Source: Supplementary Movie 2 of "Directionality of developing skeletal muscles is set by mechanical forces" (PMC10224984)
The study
The authors use live imaging, genetic perturbation and mechanical experiments, mainly in zebrafish embryos, to ask how developing facial muscles acquire their orientation and how this relates to the skeleton.

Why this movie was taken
It follows unperturbed facial development. One anaesthetised Tg(col2:mCherry, tbx1:Cre) embryo, injected with a Cre-switchable reporter and embedded in agarose at 28.5 °C, was filmed by light-sheet microscopy every 15 min, from lateral and 45-degree oblique positions. Red: col2:mCherry, cartilage cells. Green: cells with tbx1:Cre activity, including facial muscle and also blood vessels and heart. The paper calls the green reporter EGFP; the on-screen label says DsRed. The opening view is labelled 48-74 h post-fertilisation, with io (inferior oblique muscle) and ep (epiphysis) marked. The last frame shows a different, unlabelled view, so the file probably joins several clips; their order and times are uncertain. Playback is 7 frames per second. No scale is known.

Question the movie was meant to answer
When and where do labelled cartilage and muscle cells appear in the face, and how do their shapes and positions change over time?

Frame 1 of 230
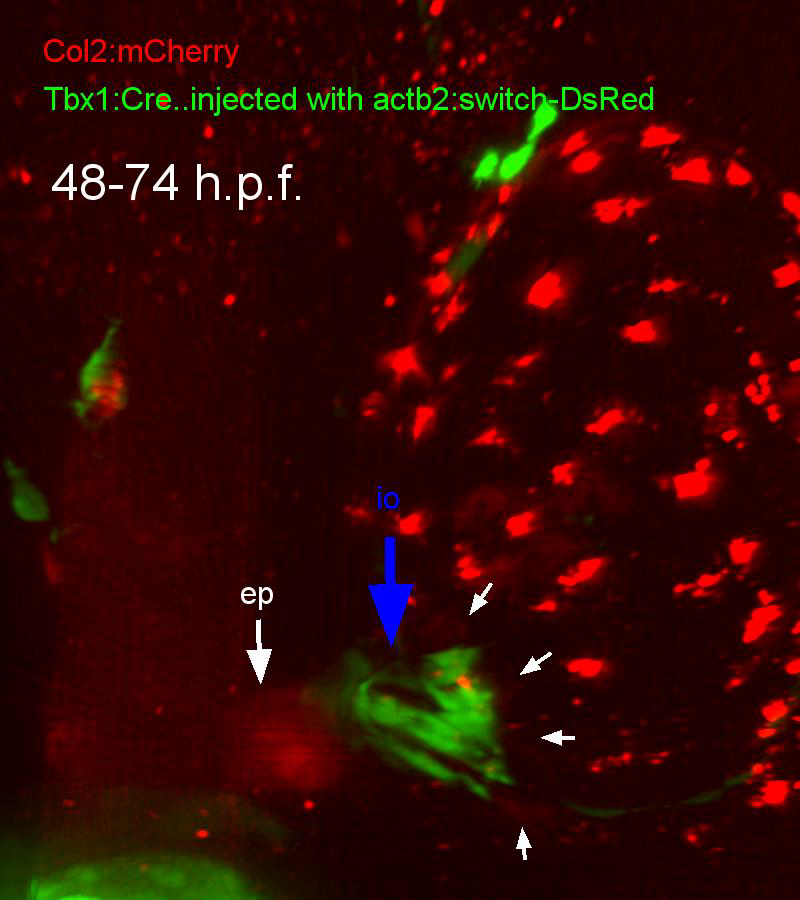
The developing zebrafish head has to fit muscles to a skeleton that is still being built. Col2-expressing cells condense and become cartilage, while head mesoderm, here marked by a history of tbx1:Cre activity, gives rise to facial and eye muscle as well as vessels and heart. Myoblasts normally elongate, fuse and attach through tendons, so that contraction pulls along a defined line. The movie asks when each tissue appears and whether muscle shape and orientation change as the cartilage grows. Because Cre switching is permanent and the reporter was injected, the signal records lineage in a mosaic subset of cells, so an unlabelled cell may still be muscle.

At the start, the inferior oblique is already a muscle: its labelled cells are long, roughly parallel strands that gather near "ep" and spread toward the eye, where the small arrows mark its edge. Beside it, the col2 signal is only a diffuse patch without resolvable chondrocytes. The notes call "ep" the epiphysis, but col2 signal next to this muscle would better fit the ethmoid plate, a skull-base cartilage. The bright, scattered stellate cells over the eye are probably autofluorescent pigment cells rather than cartilage. Elsewhere, isolated tbx1-lineage cells and a thin strand along the eye, possibly vascular, are labelled.

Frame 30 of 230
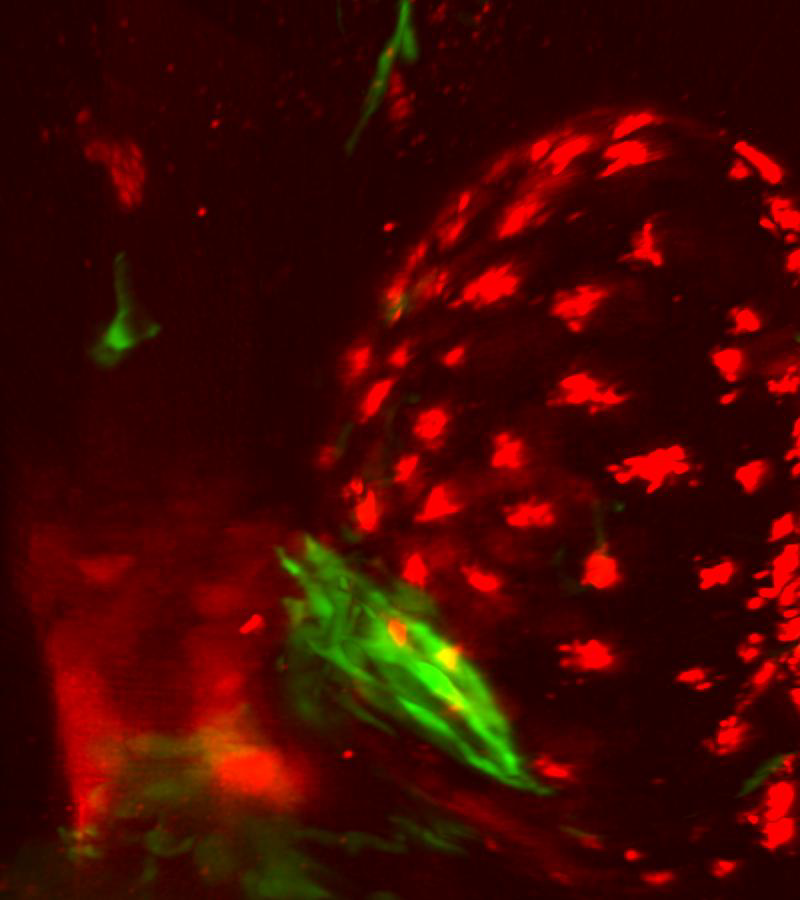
The inferior oblique is changing from a short fan into a longer, tapered muscle, a little over one and a half times its starting length. Through about the first half of the interval its labelled strands keep a broad, ragged edge toward the eye. They then draw closer to one axis, and by now they converge on a narrow tip at the eye while the opposite end reaches farther along the nasal side. Existing fibres are probably elongating and aligning, but the labelled area also roughly doubles, so newly added, fusing or brightening fibres may contribute. Some apparent lengthening could come from the head turning relative to the camera.

Meanwhile the col2 signal has grown from a patch into bands joined by a broad, weaker sheet, with the brightest part still near the muscle. This supports the ethmoid plate reading of "ep". Cartilage growth and muscle reshaping therefore overlap, but that does not show that one pulls the other. Bright tbx1-lineage cells near the eye that come and go are possibly wandering or circulating cells.

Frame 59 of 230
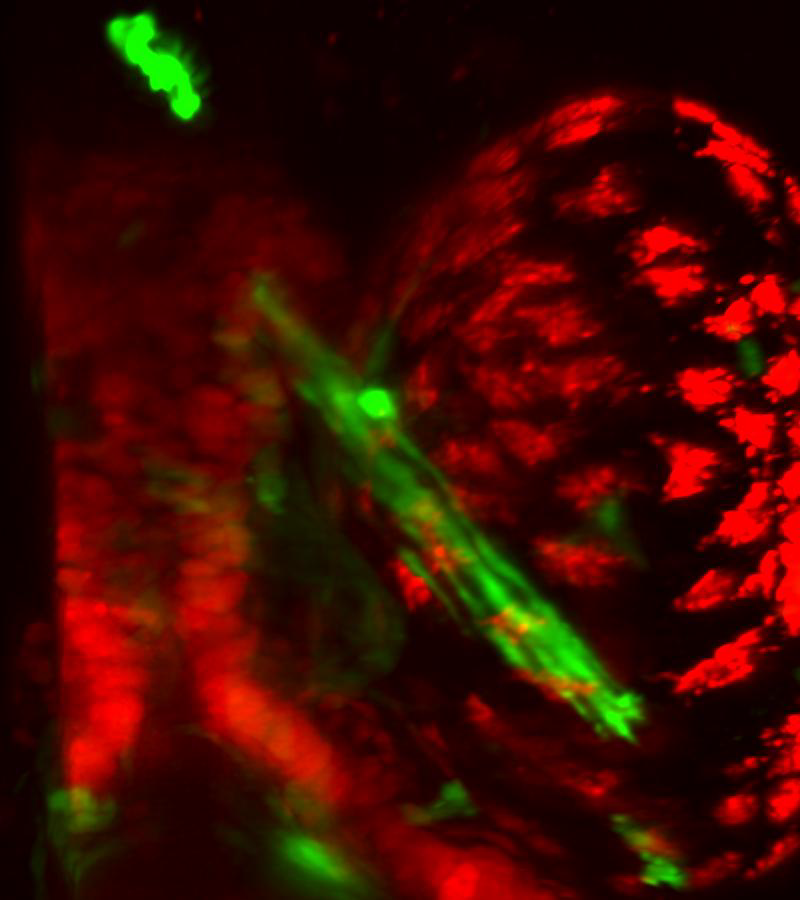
The inferior oblique is steadily becoming a long, compact cable, about two-thirds longer than before and clearly narrower. The loose side strands draw into parallel fibres while the nasal end advances and the eye end extends. The eye outline changes little, so magnification alone cannot explain this. The fibres are probably elongating and aligning between two anchors, perhaps with fusion. The eye end is now blunt and frayed, so the narrow tip noted earlier was temporary.

Alongside, the col2-expressing cells become two rods of stacked, disc-like cells, as expected of chondrocytes intercalating into columns. The rods run into a fainter sheet that expands in the same direction as the muscle's nasal end, which stays beside its margin. This strengthens the ethmoid plate reading, with the rods probably trabeculae. Growing cartilage could carry the attachment and stretch the muscle, but simultaneous independent growth would look the same.

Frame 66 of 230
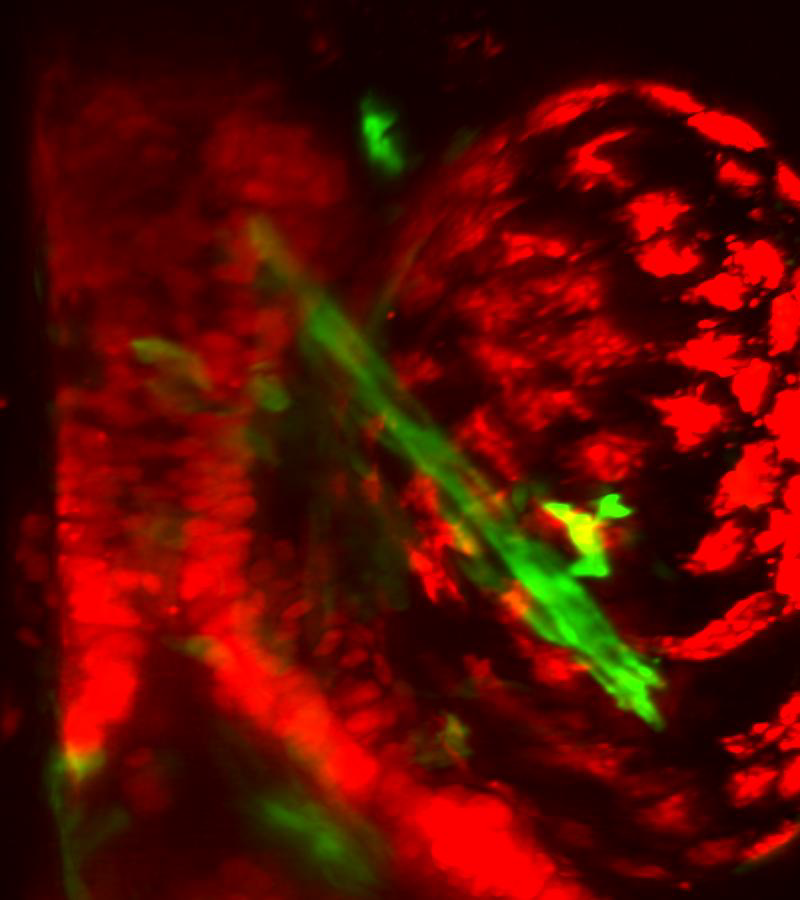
The inferior oblique keeps lengthening at a modest, steady pace, by a little under a tenth, and its nasal half slims as the loose side strands fade or join the main bundle. Most of the gain comes at the nasal end, which advances several times farther than the eye's upper edge shifts; the eye end extends only slightly. No burst of new labelled muscle cells appears, so existing fibres are probably elongating.

The col2-expressing sheet advances in the same direction by a similar distance, and thin, transversely stacked chondrocytes are now clearer along both rods. This fits a nasal attachment carried by the growing plate, though no attachment is visible. Small col2-positive cells also become distinct between one rod and the eye, perhaps a further cartilage forming.

Bright, branched tbx1-lineage cells change shape and position between neighbouring frames, and one appears suddenly beside the muscle. They are more likely crawling immune cells, such as macrophages, than circulating ones.

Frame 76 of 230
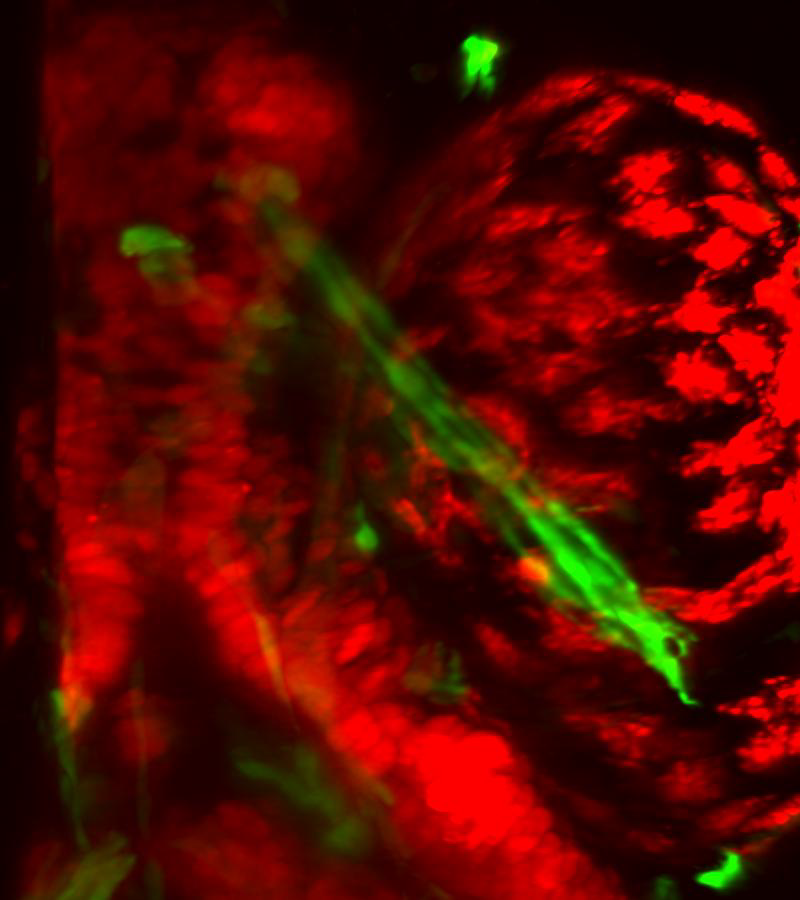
The inferior oblique is now refining its fibre bundle more than growing. It lengthens by only about a twentieth and keeps the same orientation, while its eye-side half resolves into separate parallel strands and its frayed end draws into a fine point in the later part of the interval. Fibres are probably aligning and maturing, with that point possibly marking where tendon will anchor. The nasal end swells into a rounded, dimmer knob continuous with the fibres, perhaps a broadening fibre end, though the label cannot separate it from an adjoining cell.

The plate ahead of the cartilage rods is still extending: its front advances nasally nearly twice as far as the rods and their junction, with intermediate shifts between. The muscle's nasal tip advances farther than the junction and only slightly less than the plate's front. Pigment over the eye also shifts nasally by about as much as the rods, so head displacement or rotation accounts for part of the motion. The extra advance of plate and muscle tip fits growing cartilage carrying the attachment, without proving it.

The branched cell leaves the muscle quickly without visible disruption, supporting a migratory identity.

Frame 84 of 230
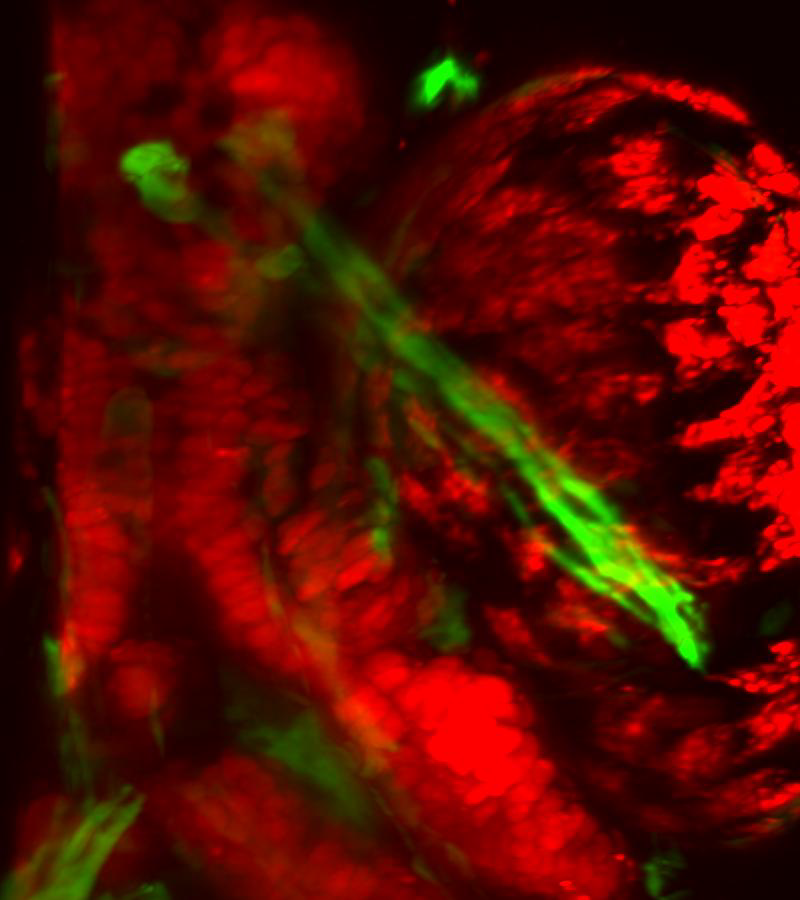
The inferior oblique is mostly holding its length and orientation while its fibres rearrange. Both ends shift nasally by roughly similar amounts, so any lengthening is only a few percent. In the eye-side half, a strand separates along the nasal-facing flank, and the fine point shortens into a thicker, blunt end. My suggestion that this point marked a tendon anchor is therefore weaker; it was probably a transient fibre protrusion.

The cartilage rods, the plate and the pigment pattern over the eye now shift the same way by nearly uniform amounts, though the eye's upper edge barely moves. Whole-head displacement or rotation therefore explains most of this motion. Plate extension and muscle lengthening have both slowed, which would fit a link between them but could also be coincidence. Between rod and eye, the small col2-positive cells become more distinct, elongated profiles, as expected of maturing chondrocytes.

Over the plate, one tbx1-lineage cell persists and gradually enlarges, with a faint tail toward the muscle's nasal end. It moves nasally about twice as far as the plate beneath it, so it is probably crawling or carried in another layer. Its identity is unclear, but it differs from the branched cells, which appear, change shape and vanish between neighbouring frames.

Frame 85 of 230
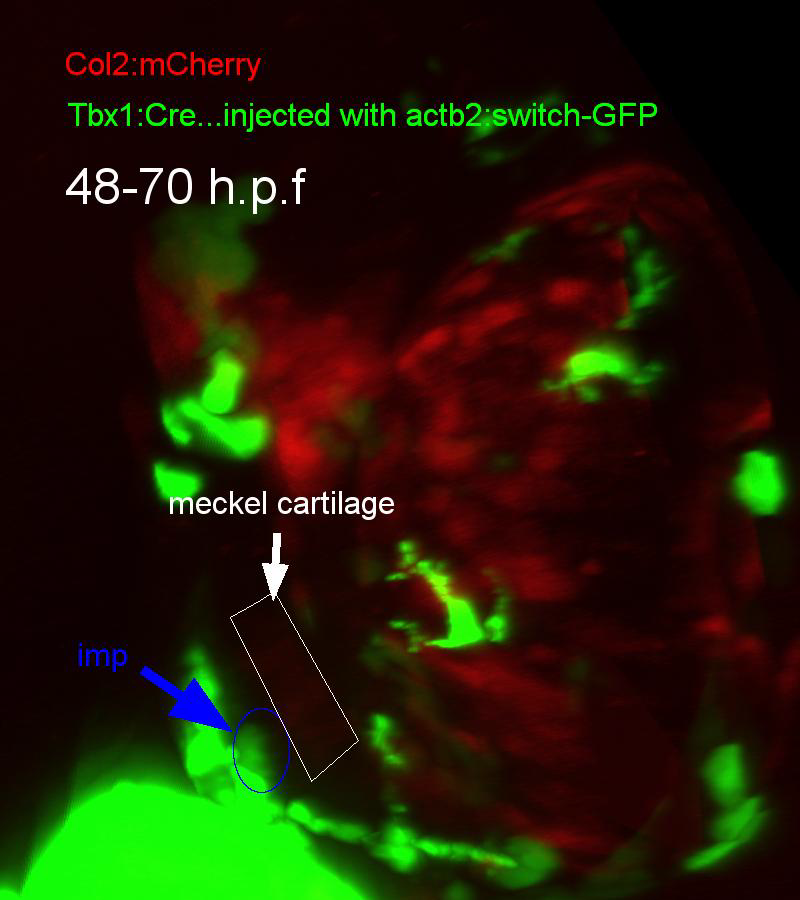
The movie now restarts at 48 h in a new clip centred on the lower jaw, so the missing inferior oblique and rods are a change of view and stage, not tissue loss.

Here the first-arch jaw has barely begun to differentiate. Col2 signal is almost absent from the outlined site of Meckel's cartilage, so its precursors have probably not yet switched on the reporter strongly, although weak signal deeper in the tissue could be missed. Beside it, the "imp", probably the intermandibularis posterior, is only a small, faint group of tbx1-lineage cells without resolvable fibres. Muscle progenitors therefore seem to be in place before recognisable cartilage, and the imp still lacks a clear orientation. Col2 is already evident between nose and eye, suggesting that the skull base leads the jaw.

The very bright mass below is probably heart, though yolk autofluorescence could contribute. The beaded chain running from it under the eye may be vascular, and the branched cells over the eye may be migratory.

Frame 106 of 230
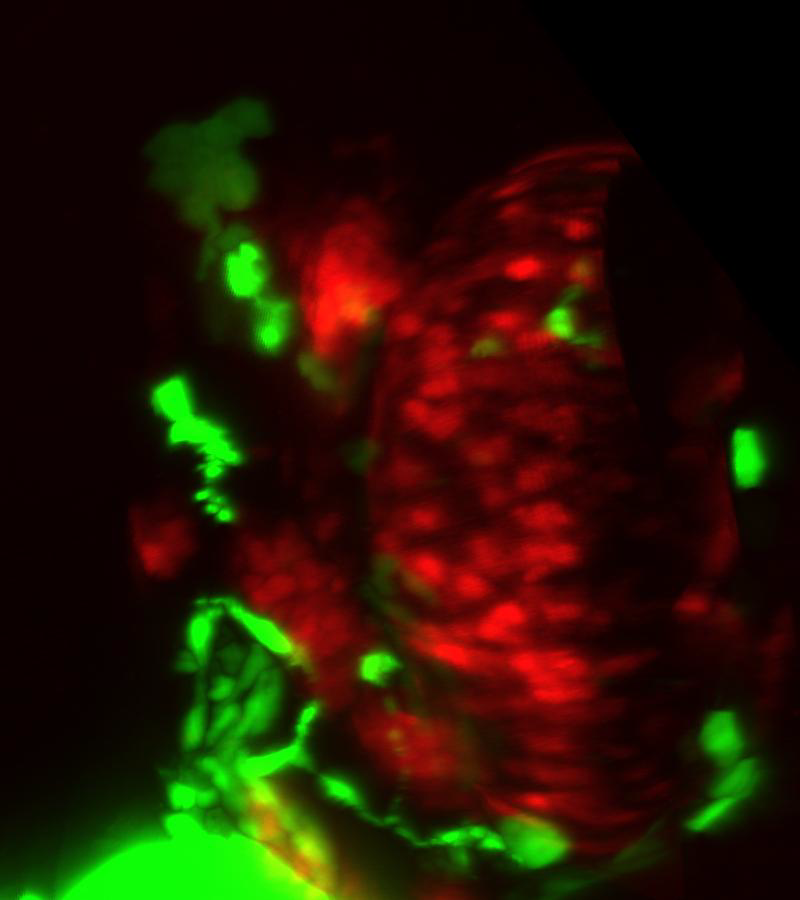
The lower jaw is now starting to make both its cartilage and its muscle. After an initial static hold, col2 signal rises from a faint haze into a band of plump, rounded cells near the outlined Meckel's site, now nearer the nose. A second mass behind it, perhaps palatoquadrate, follows. The cells are not yet stacked like the earlier skull-base rods, so this is probably early chondrogenesis. Col2 signal also strengthens over the eye, so part of the general brightening may be reporter accumulation.

Next to Meckel's, the faint imp group becomes a cluster of elongated tbx1-lineage cells, many lying at an angle to the cartilage band. Myoblasts are therefore probably elongating as cartilage appears, although better exposure from the bright mass could reveal cells already there. That mass recedes while the jaw tissue advances, consistent with the jaw growing clear of heart and yolk.

Thin, continuous labelled strands now frame the cluster and join the beaded chain, supporting a vascular identity.

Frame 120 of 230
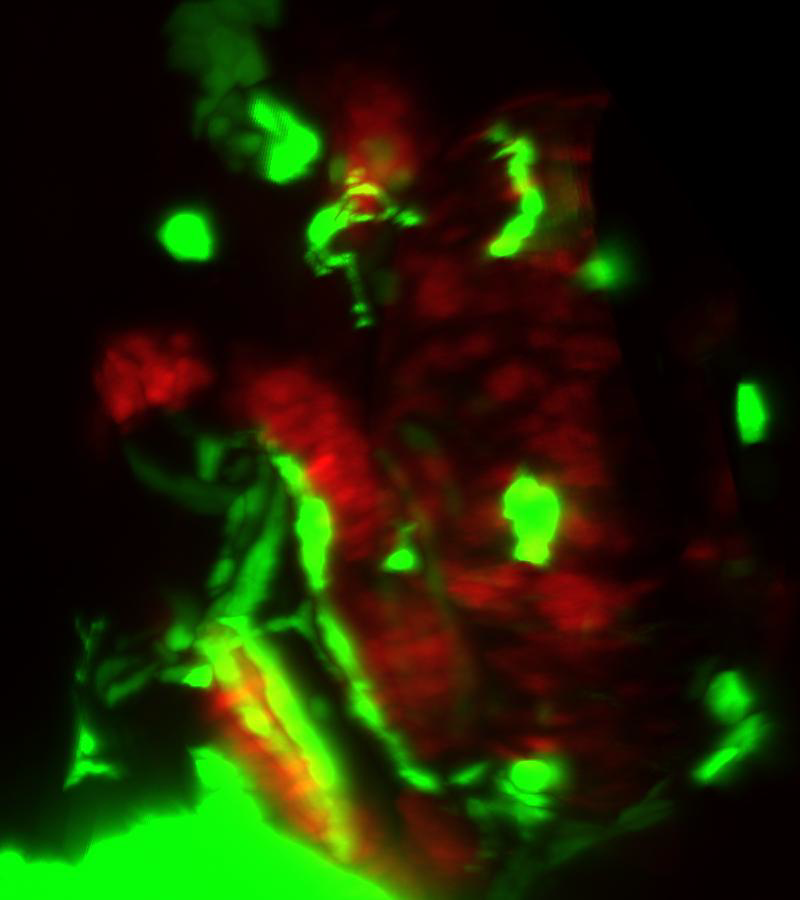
The lower jaw is turning clusters of early cartilage and muscle cells into ordered rods and fibres. In the Meckel's band, rounded col2-positive cells flatten and stack crosswise, most clearly late in the interval, probably by intercalation, as in the skull-base rods. The presumed palatoquadrate also becomes more ordered. Since col2 signal over the eye fades meanwhile, the jaw cartilage is not simply part of a general brightening.

The imp cluster resolves into fewer, longer, nearly parallel strands between the tip of Meckel's and a second col2 rod, probably the ceratohyal. The whole muscle lengthens by roughly a quarter, mostly in the later half, while it narrows, so its cells are probably elongating, aligning and perhaps fusing as their span grows. Cartilage and muscle thus become ordered together, without showing which guides which.

Jaw and nasal tissue shift forward together relative to the eye, suggesting head straightening or rotation besides jaw growth. The vessel-like frame closes along Meckel's early in the interval: bright cells and processes bridge its open side, then settle into a thick strand that straightens beside the rod. This could be vessel assembly, or crawling cells passing along it. Branched cells elsewhere rapidly change shape and position, supporting a migratory identity.

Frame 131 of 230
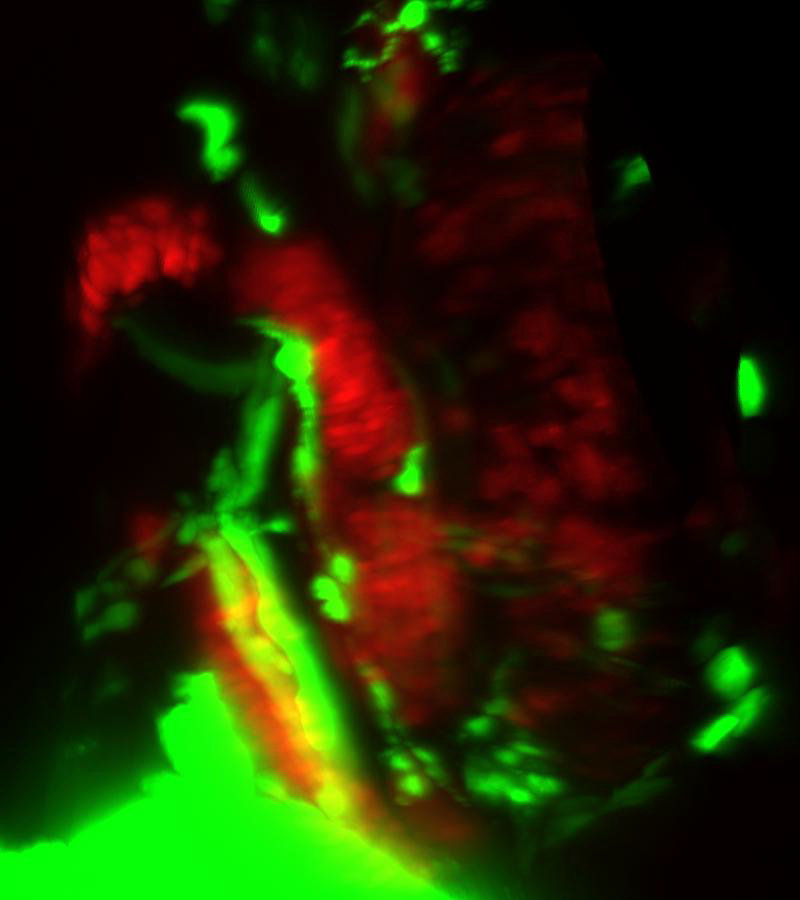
The jaw is extending forward while its cartilage cells become more orderly. Meckel's tip advances farther than the presumed joint with the palatoquadrate, and the eye shifts much less. The rod therefore probably lengthens in addition to any head straightening. Its col2-positive cells flatten into closer crosswise stacks, and those of the palatoquadrate align too.

The separate col2 mass across from Meckel's brightens and arches, so it is probably the opposite Meckel's rod near the midline. A faint tbx1-lineage band joins the two as a cleaner arc, which would fit the intermandibularis anterior. The imp keeps nearly the same angle and lengthens by up to a tenth as its strands gather into a slimmer bundle; both ends move forward with their neighbouring cartilages, the front end slightly farther. Labelled strands beside the ceratohyal are exposed farther back, probably another muscle following that rod.

The vessel-like strand briefly extends a process from its front end, then withdraws it; later its middle thins and becomes beaded. This suggests remodelling, though parts may leave the imaged depth.

